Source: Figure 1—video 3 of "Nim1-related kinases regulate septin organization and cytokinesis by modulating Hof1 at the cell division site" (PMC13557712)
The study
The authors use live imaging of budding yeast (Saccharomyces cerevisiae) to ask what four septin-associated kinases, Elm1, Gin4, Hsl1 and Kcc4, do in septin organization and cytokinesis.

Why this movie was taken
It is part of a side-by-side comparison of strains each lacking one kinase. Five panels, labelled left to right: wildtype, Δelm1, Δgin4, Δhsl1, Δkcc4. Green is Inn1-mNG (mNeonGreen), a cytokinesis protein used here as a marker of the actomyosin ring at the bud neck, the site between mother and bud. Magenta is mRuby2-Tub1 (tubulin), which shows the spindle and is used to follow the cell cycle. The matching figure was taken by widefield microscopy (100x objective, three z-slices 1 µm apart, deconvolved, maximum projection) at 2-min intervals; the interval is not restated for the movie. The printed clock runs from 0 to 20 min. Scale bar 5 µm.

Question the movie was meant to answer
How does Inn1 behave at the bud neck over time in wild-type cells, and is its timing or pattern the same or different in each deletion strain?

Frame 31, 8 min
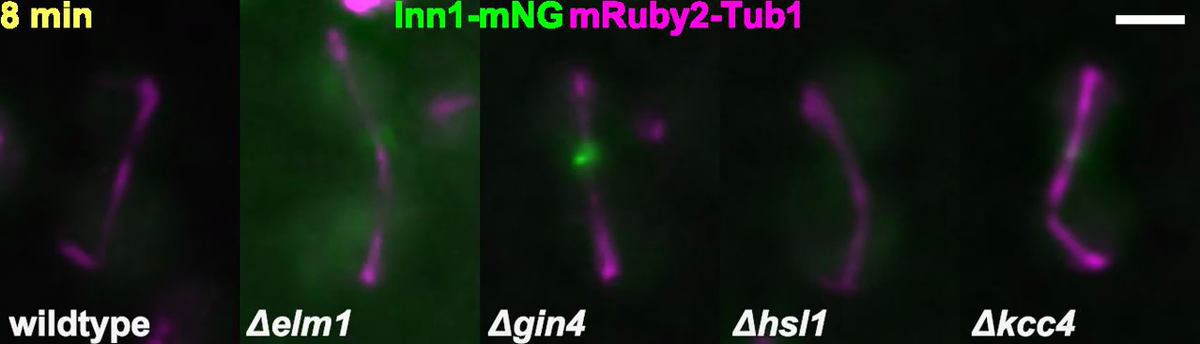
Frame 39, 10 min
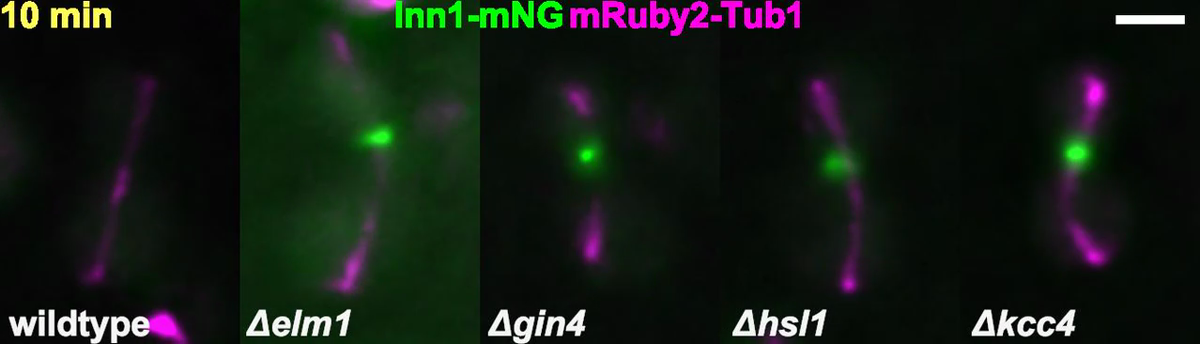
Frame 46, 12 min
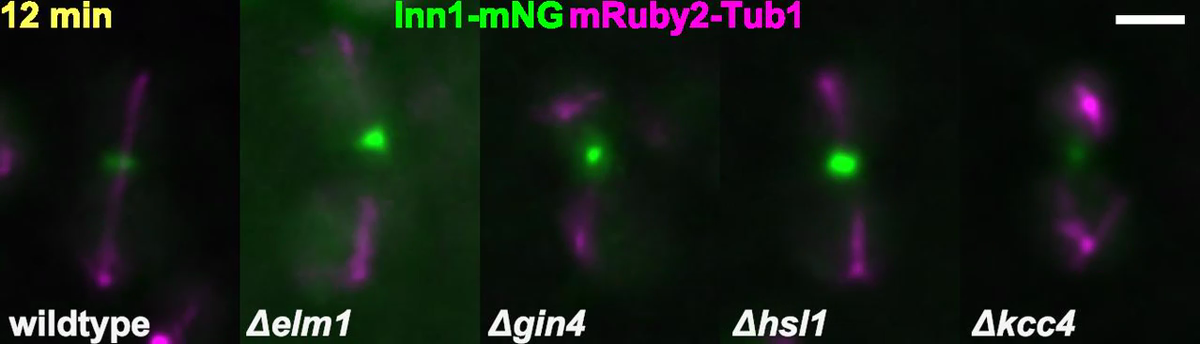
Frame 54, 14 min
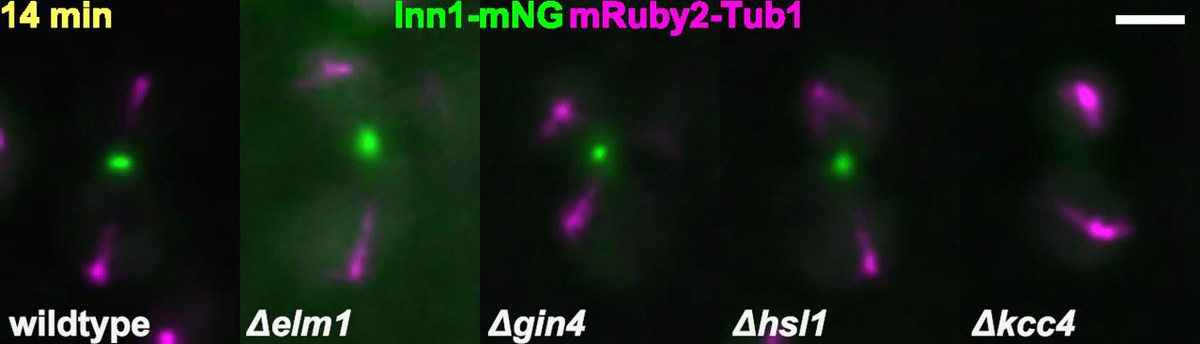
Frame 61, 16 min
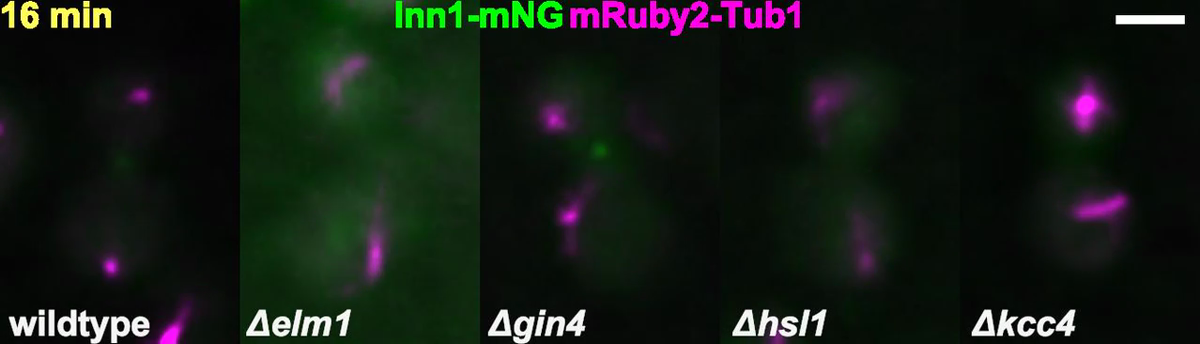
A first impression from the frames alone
Inn1 loads on one side in Δgin4, then closes to a dot that drifts across the neck. At 8 min the Δgin4 Inn1 patch is brighter on one side with a fainter tail. By 10 min it is a dot, and from 10 to 14 min the dot shifts sideways by roughly 1 µm, toward the side that was fainter at first. It stays there as it dims at 16 min. The wild-type patch shows no comparable shift between 12 and 14 min, and the neighbouring microtubule focus in the Δgin4 panel hardly moves from 2 to 12 min. This suggests closure toward one side of the neck, as if part of the ring were anchored more firmly or pulled less. Loss of a septin-associated kinase could do this by making the septin scaffold uneven around the neck. This is one cell, seen in projection.

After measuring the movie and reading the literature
Division ring closes lopsidedly in Δgin4 yeast cell
In the one Δgin4 yeast cell shown, the division-ring protein Inn1 appears near one edge of the bud neck and its spot moves over a micrometre sideways as it closes, which fits the lopsided constriction the paper already reports for this mutant.

What cannot be tested comes first: the movie has one cell per strain, no neck or septin marker and no end-on view. Whether loss of Gin4 causes the shift, and whether the ring is unevenly anchored, is therefore untested here.

When budding yeast divide, a ring at the neck between mother and bud closes inward. The first reader saw that in the Δgin4 cell the ring protein Inn1 appears on one side and its spot then slides across the neck. In that cell (1 of 1) this is real. Among 11 true time points, the patch at 8 min is brightest on the left with a faint tail to the right. The bright core then moves right at every step, from x = 582 to 600 px by 16 min, or 1.3 µm, with 0.9 µm of it between 10 and 14 min. After subtracting the movement of mother and bud, the shift is 1.3–1.6 µm, against registration noise of about 0.4 µm. The four control cells, one per strain, show 0.6 µm or less by the same measure. They are not motionless: Δhsl1 reaches 0.5–0.6 µm at one step and wild type changes sign within noise. Δelm1, where the paper also reports asymmetry, gives only −0.3 to −0.5 µm once drift is removed.

The reader's interpretation is partly supported. The start at 8 min is off-side and the travel is toward the initially fainter side. But both projected edges advance, the right by 13 px and the left by 18 px, and the final dot lies near a rough midline. Closure at an off-centre point is not shown. My best reading is one-sided constriction across the neck. A complete ring whose right side was dim at 8 min remains possible, helped by a weak 6-min signal that is not clearly off-side and by coarse z-sampling. Neck kinking is less likely, since the dot moved before the bodies did.

The paper reports the phenomenon. It describes abnormal Inn1 constriction in Δelm1 and Δgin4, citing this video, plots cells with asymmetric constriction, and likens gin4Δ to hof1Δ, proposing a role for Gin4 in anchoring Hof1. Its figures could not be opened. One-sided contraction is also known in cdc55Δ, in 86% of cells with the septum growing from one side, and in stressed bni5Δ cells. What is left as new is the spot's path in a single cell, so I score it low.

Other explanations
1. Neck tilting or kinking as the cells separate (about 13%). For: the bud shifts up and left 7–10 px at 14–18 min. Against: the dot has moved 10–12 px by 12 min, when both bodies are within about 2 px in x, and the bodies go the other way. Not excluded without a neck marker.

2. Complete, centred ring with its right side dim or not yet loaded at 8 min, plus coarse z-sampling (about 14%). For: faint tail, centred-looking 6-min signal, end near midline, three z-slices 1 µm apart. Then only the loading is uneven and the closure is central. Against: the bright spot keeps moving at 12–14 min when the patch is already narrow (FWHM 1.23 then 1.16 µm).

3. Whole-cell or stage drift (under 3%): opposite in sign for Δgin4. It does explain most of the raw Δelm1 shift.

4. Saturation or display scaling (under 1%): low-threshold centroids and edges agree.

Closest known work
PMC13557712 (source, opened): nearest. Same strain, marker and phenotype name; lacks a measured path.

PMC8888506 (opened): in cdc55Δ, Myo1 contraction is asymmetric in 86% of cells (N=69) and the primary septum grows from one side in 85% by EM; chs3Δ 82%. Same phenotype class, different gene and marker.

PMC12591035 (opened): asymmetric Myo1 constriction in bni5Δ under stressful imaging, and in 18% of wild-type cells with an actin drug. Different gene; shows imaging stress can produce asymmetry in a sensitised mutant.

PMC4758748 (opened by keyword): no match.

Nishihama 2009, tried as PMC2711614, not in the open collection; known here only through the source's citation.

Left as new: only the path of the spot in one cell.

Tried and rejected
Drift as the cause in Δgin4: rejected by three registrations. Δelm1 as a second case: not supported, −0.3 to −0.5 µm net with 10 px noise. The claim that wild type does not move at all: narrowed, because its registration is noisy (up to 8 px) and its net shift changes sign. Hof1 movie as a repeat: the Δgin4 patch wanders within about 20 px after it appears, without clear net travel; Hof1 in Δelm1 moved about 24 px raw, body drift not corrected. Diffuse outline as a true neck edge at 8–14 min: abandoned, contaminated by Inn1 halo and a neighbour.

